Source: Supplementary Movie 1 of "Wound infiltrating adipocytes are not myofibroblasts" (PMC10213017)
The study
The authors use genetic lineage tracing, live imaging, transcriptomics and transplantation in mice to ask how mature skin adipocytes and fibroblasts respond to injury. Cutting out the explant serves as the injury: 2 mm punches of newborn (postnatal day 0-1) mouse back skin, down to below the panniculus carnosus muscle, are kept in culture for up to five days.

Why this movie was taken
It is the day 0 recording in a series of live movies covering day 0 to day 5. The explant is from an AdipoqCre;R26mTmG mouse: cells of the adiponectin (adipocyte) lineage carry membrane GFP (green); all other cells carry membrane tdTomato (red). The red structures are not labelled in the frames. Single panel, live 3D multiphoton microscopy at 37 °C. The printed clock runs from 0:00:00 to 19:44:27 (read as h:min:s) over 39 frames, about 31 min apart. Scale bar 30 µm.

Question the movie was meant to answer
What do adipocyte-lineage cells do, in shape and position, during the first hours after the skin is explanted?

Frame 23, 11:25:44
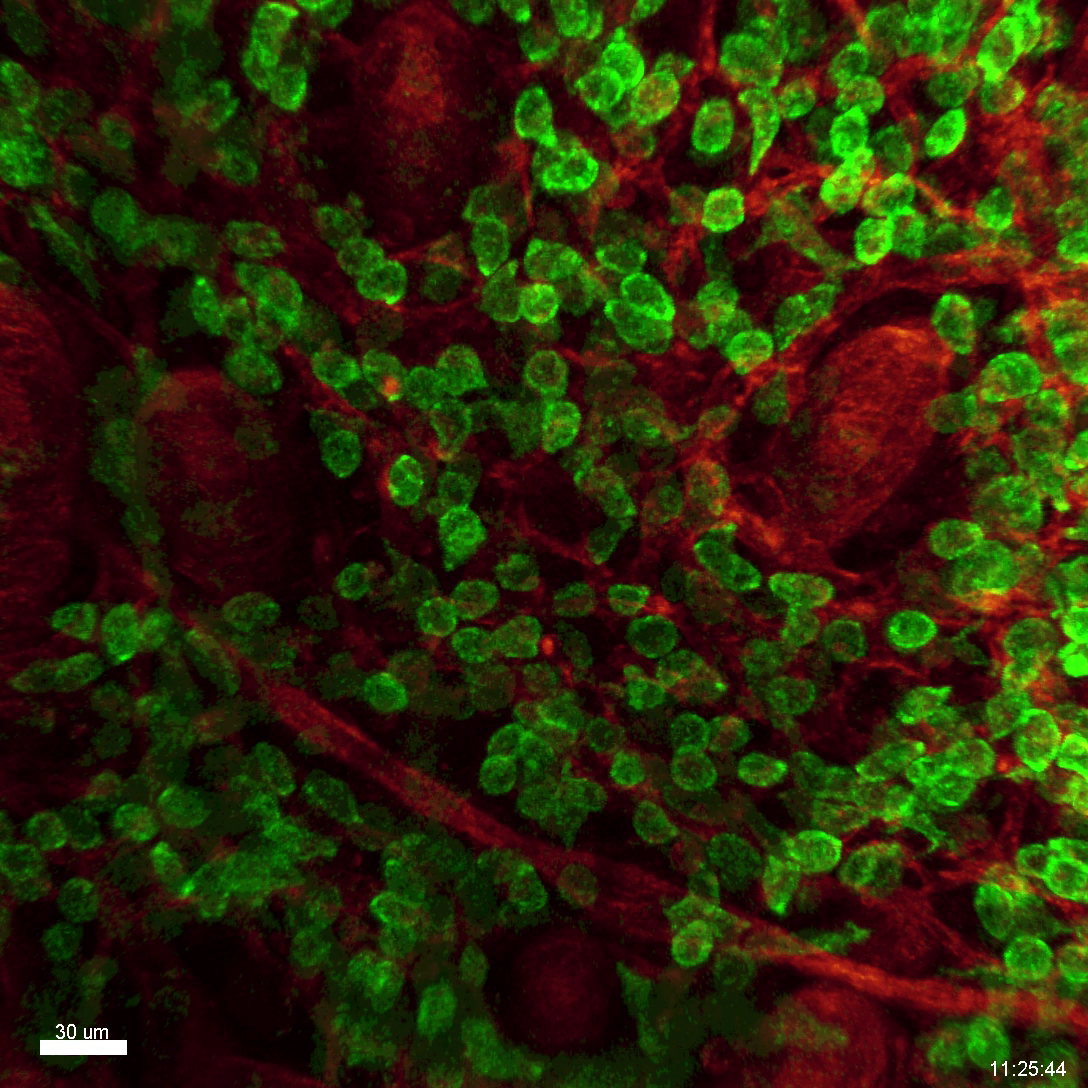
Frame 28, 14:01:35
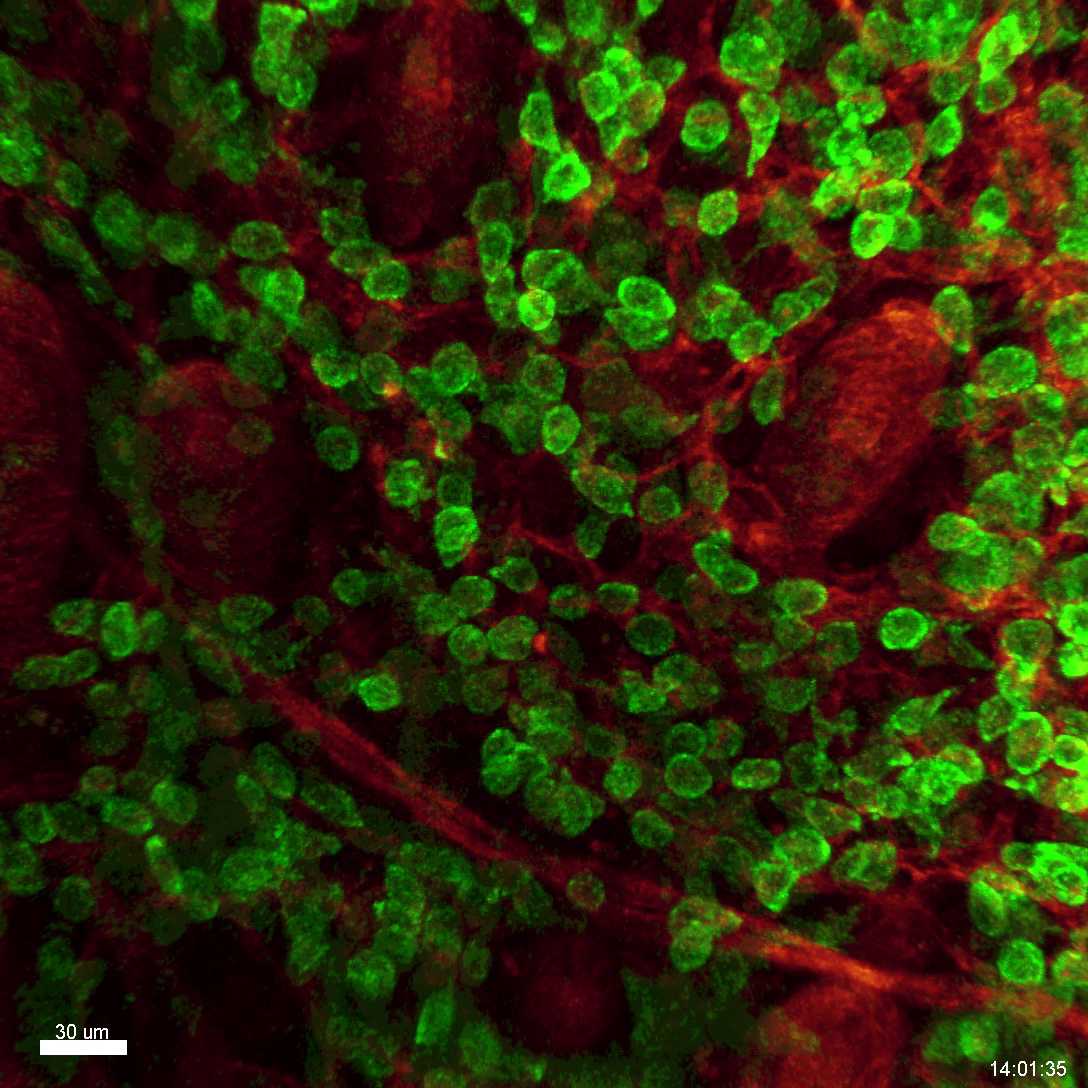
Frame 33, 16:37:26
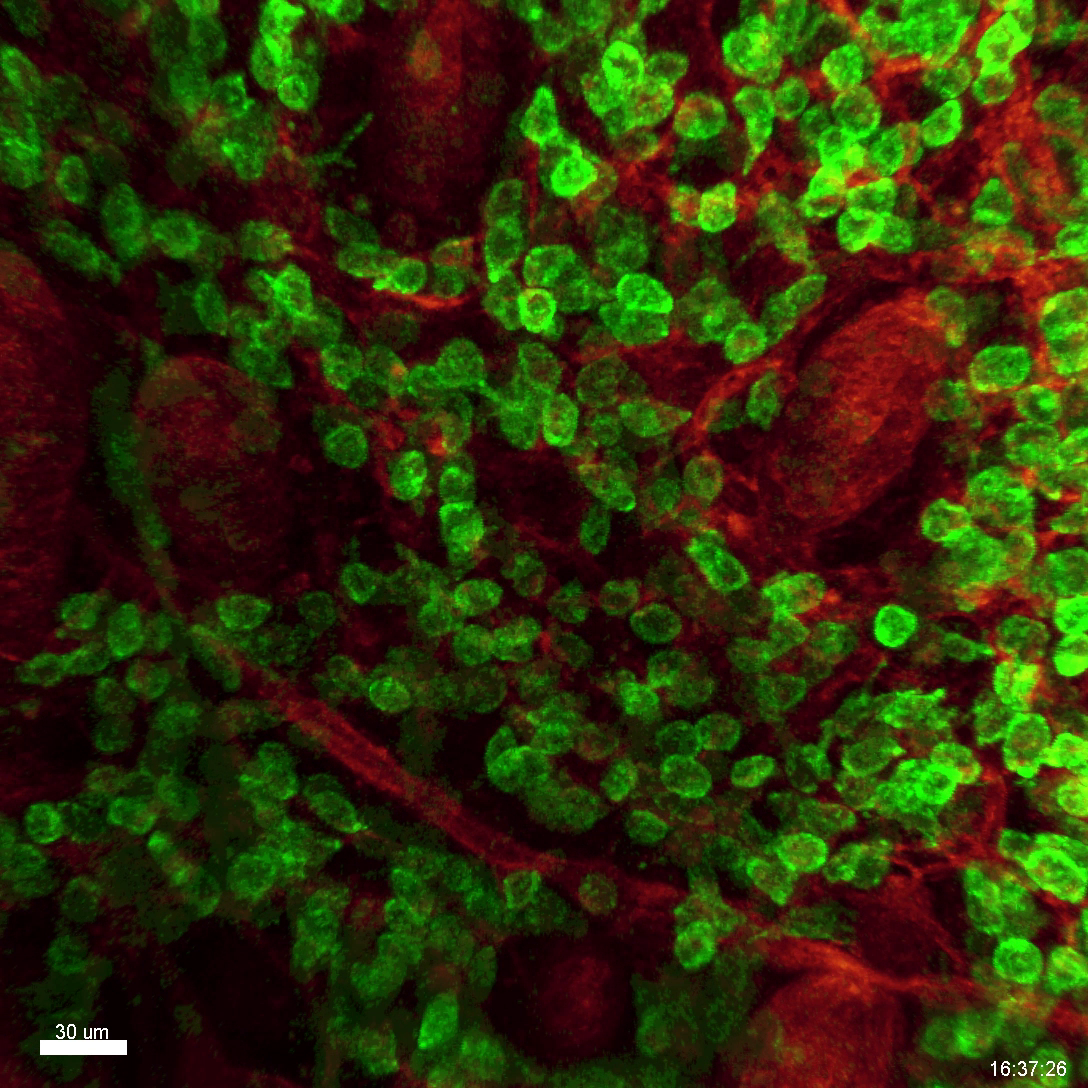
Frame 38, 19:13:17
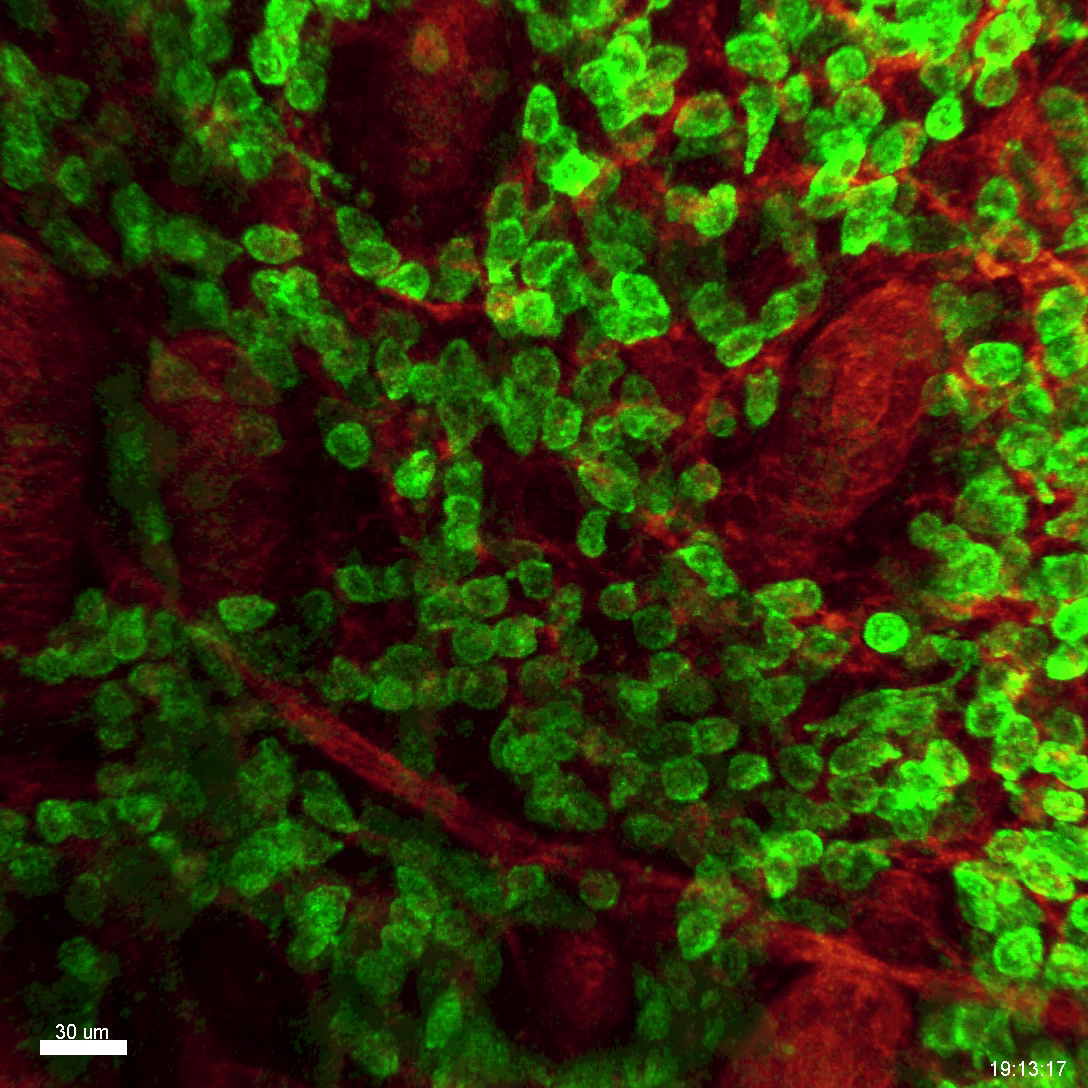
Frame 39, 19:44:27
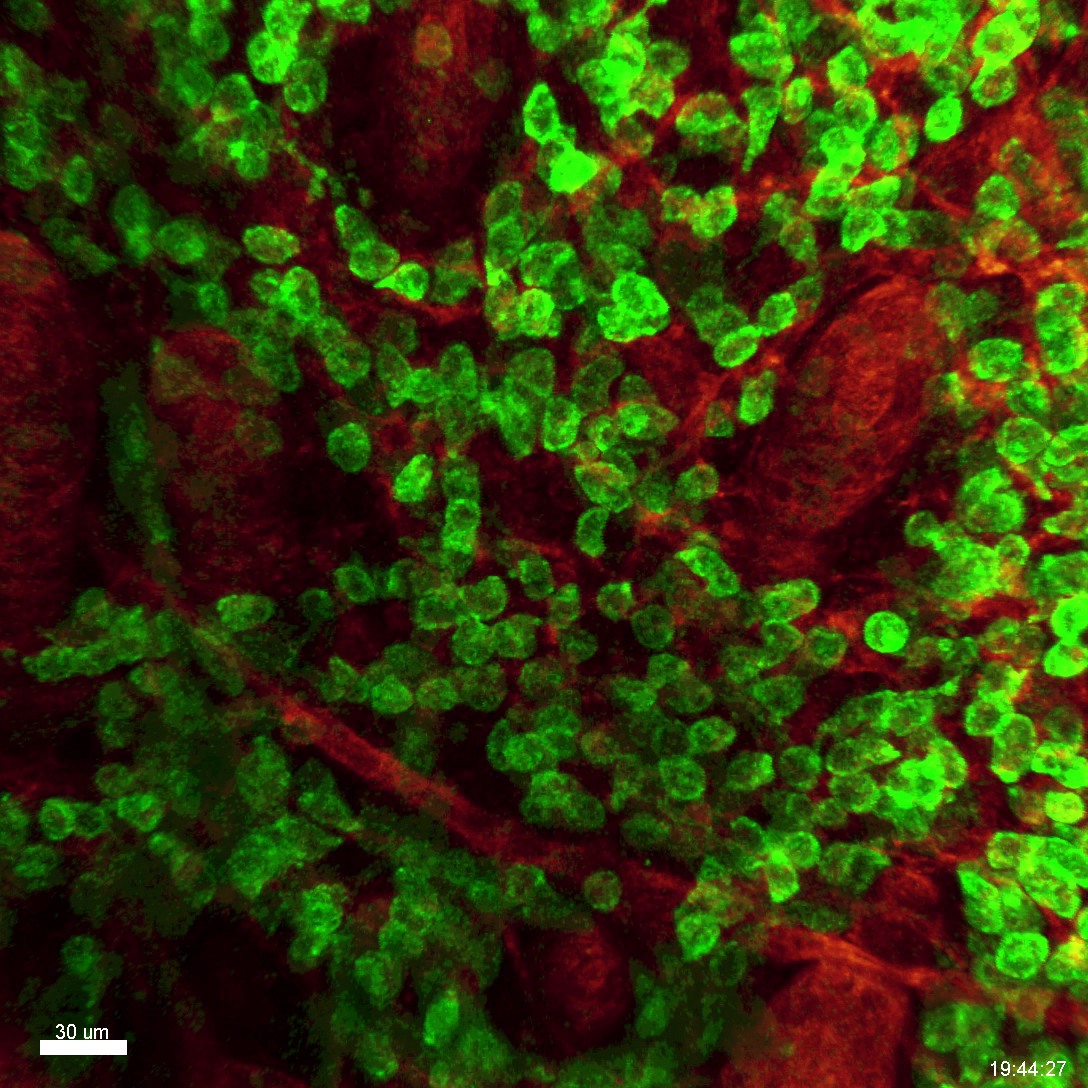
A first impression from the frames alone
Short changing points precede an aligned elongation in one adipocyte-lineage patch. Seen: ragged, branched GFP edges appear from about 12.5 h and keep changing, then a long flattened profile forms by 19 h and is still extended at the end, while nearby cells stay rounded. Inference: exploratory protrusion may come before polarised elongation, making this patch an early responder on day 0. Overlapping cells could account for part of the length, and membrane blebbing could look ragged at this time resolution.

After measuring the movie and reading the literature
One apparently long fat cell is probably two
In one patch of freshly cut mouse skin, a dim fat-lineage cell (or a large process of one) puts out short changing arms at about 13-18 hours and comes to overlap an oval neighbour, so the 'long cell' seen at 19 hours is probably at least two overlapping bodies rather than one cell that stretched.

Adipocytes in newborn mouse skin leave their round shape after the skin is cut out. The question was whether one patch shows short exploratory arms followed by elongation of the same cell. The test that would decide it, separating bodies in depth, cannot be run on this projection, and the patch cannot be followed into day 1. All that follows concerns 1 profile in 1 patch.

The arms are real. Between about 13 and 18 h, thin green processes fork, shorten and reappear at the upper-left of the cluster, while registration is stable to 0.2 px per frame. They are thin and branched, and the body spreads instead of fragmenting, which makes cell death unlikely but does not exclude it.

The elongation is weaker. A bright, oval, spiky cell that forms part of the final long profile was there from the first hour, and had shortened from 33-40 um to about 23 um by 11 h. Between 14.0 and 14.5 h the connected outline doubles from about 28 to 59 um at 6 of 10 thresholds, while at the highest threshold the bright core stays at 23-30 um through 18.7 h. Just before, a separate branched object stands to the left. I infer that it came to overlap the oval cell, with a probability of about 0.65.

Three results limit this. A lone day 1 cell mostly changes size gradually and agrees across thresholds, but in some frames its dim parts also drop out. The filling of the gap from the far end is steady on one line through the profile, stepwise on another and almost absent on a third, so the speed is rough. And mean green nearly doubles while borders blend after 17 h; a late lengthening of the incoming body, or its rise from depth, remains possible.

The patch is not unique. It has a ragged process by 11.4 h, a branched cell works beside a hair follicle at the same time, and it ranks only at the 85th percentile for transient protrusions. 'Early responder' is not supported.

The general sequence is the paper's own: small protrusions from about twenty minutes, then oval and spindle forms by 24 h, plotted in Figure 2b and shown in a day 1 cell in Figure 2c. All 4 other movies opened contain branched or elongated cells. The nearest parallel outside it is the Drosophila fat body. What is left is a caution: in this dense day 0 field, one long outline is probably not one long cell.

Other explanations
1. One cell protrudes, then polarises and elongates (first reader). For: order in time; 1 day 1 cell does this in Fig. 2c; a dim process can be lost at high threshold in a true single cell. Against: doubling in one frame by joining a separate branched object seen one frame earlier, core unchanged. About 0.17.
2. Visibility or depth change: a thin cell already present rises into the volume or above display threshold. For: mean green nearly doubles; a faint sheet left of the oval cell is seen around frames 24-27; the stepwise filling at 0 px offset. Against: thresholds were normalised to each frame's 90th percentile; arms fork and retract. As the main cause, about 0.12.
3. Dying or blebbing cells. For: one neighbour becomes compact and saturated late. Against: thin branched arms persist for about 5-6 h and the body spreads instead of fragmenting; no death marker, so not excluded. About 0.06.
4. Drift, splice or codec artefact: registration is stable and neighbours stay in place; under 0.01.

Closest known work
PMC10213017 (source, opened): nearest. Same phenomenon in the same explants: small protrusions, then oval/spindle, then elongated. Left as new: only the measurement that this one day 0 long profile is probably composite.
PMC6113741 (opened): Drosophila fat body cells swim to wounds by peristaltic waves, then make lamellipodia and blebs at the wound; other organism and other motion.
PMC4406742 (opened): mature adipocytes in culture become spindle-shaped, then fibroblast-like by 10 days; slower, no protrusion sequence in the passages read.
PMC4450286 (abstract only): round porcine adipocytes become spindle-shaped in culture.

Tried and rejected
Thin-structure fraction (opening residue): caught rims and gaps, not relied on. Transient-protrusion count: catches the arms seen by eye (292 px in the patch at frame 28; 234, 58, 145, 146 px at the hair follicle in frames 28-31) but does not single out the patch. Band-limited length fails in frames 1-2 and 38-39, where neighbours enter. Front speed: depends on axis offset, no longer used as a main argument. Literature searches gave no closer case than the source.

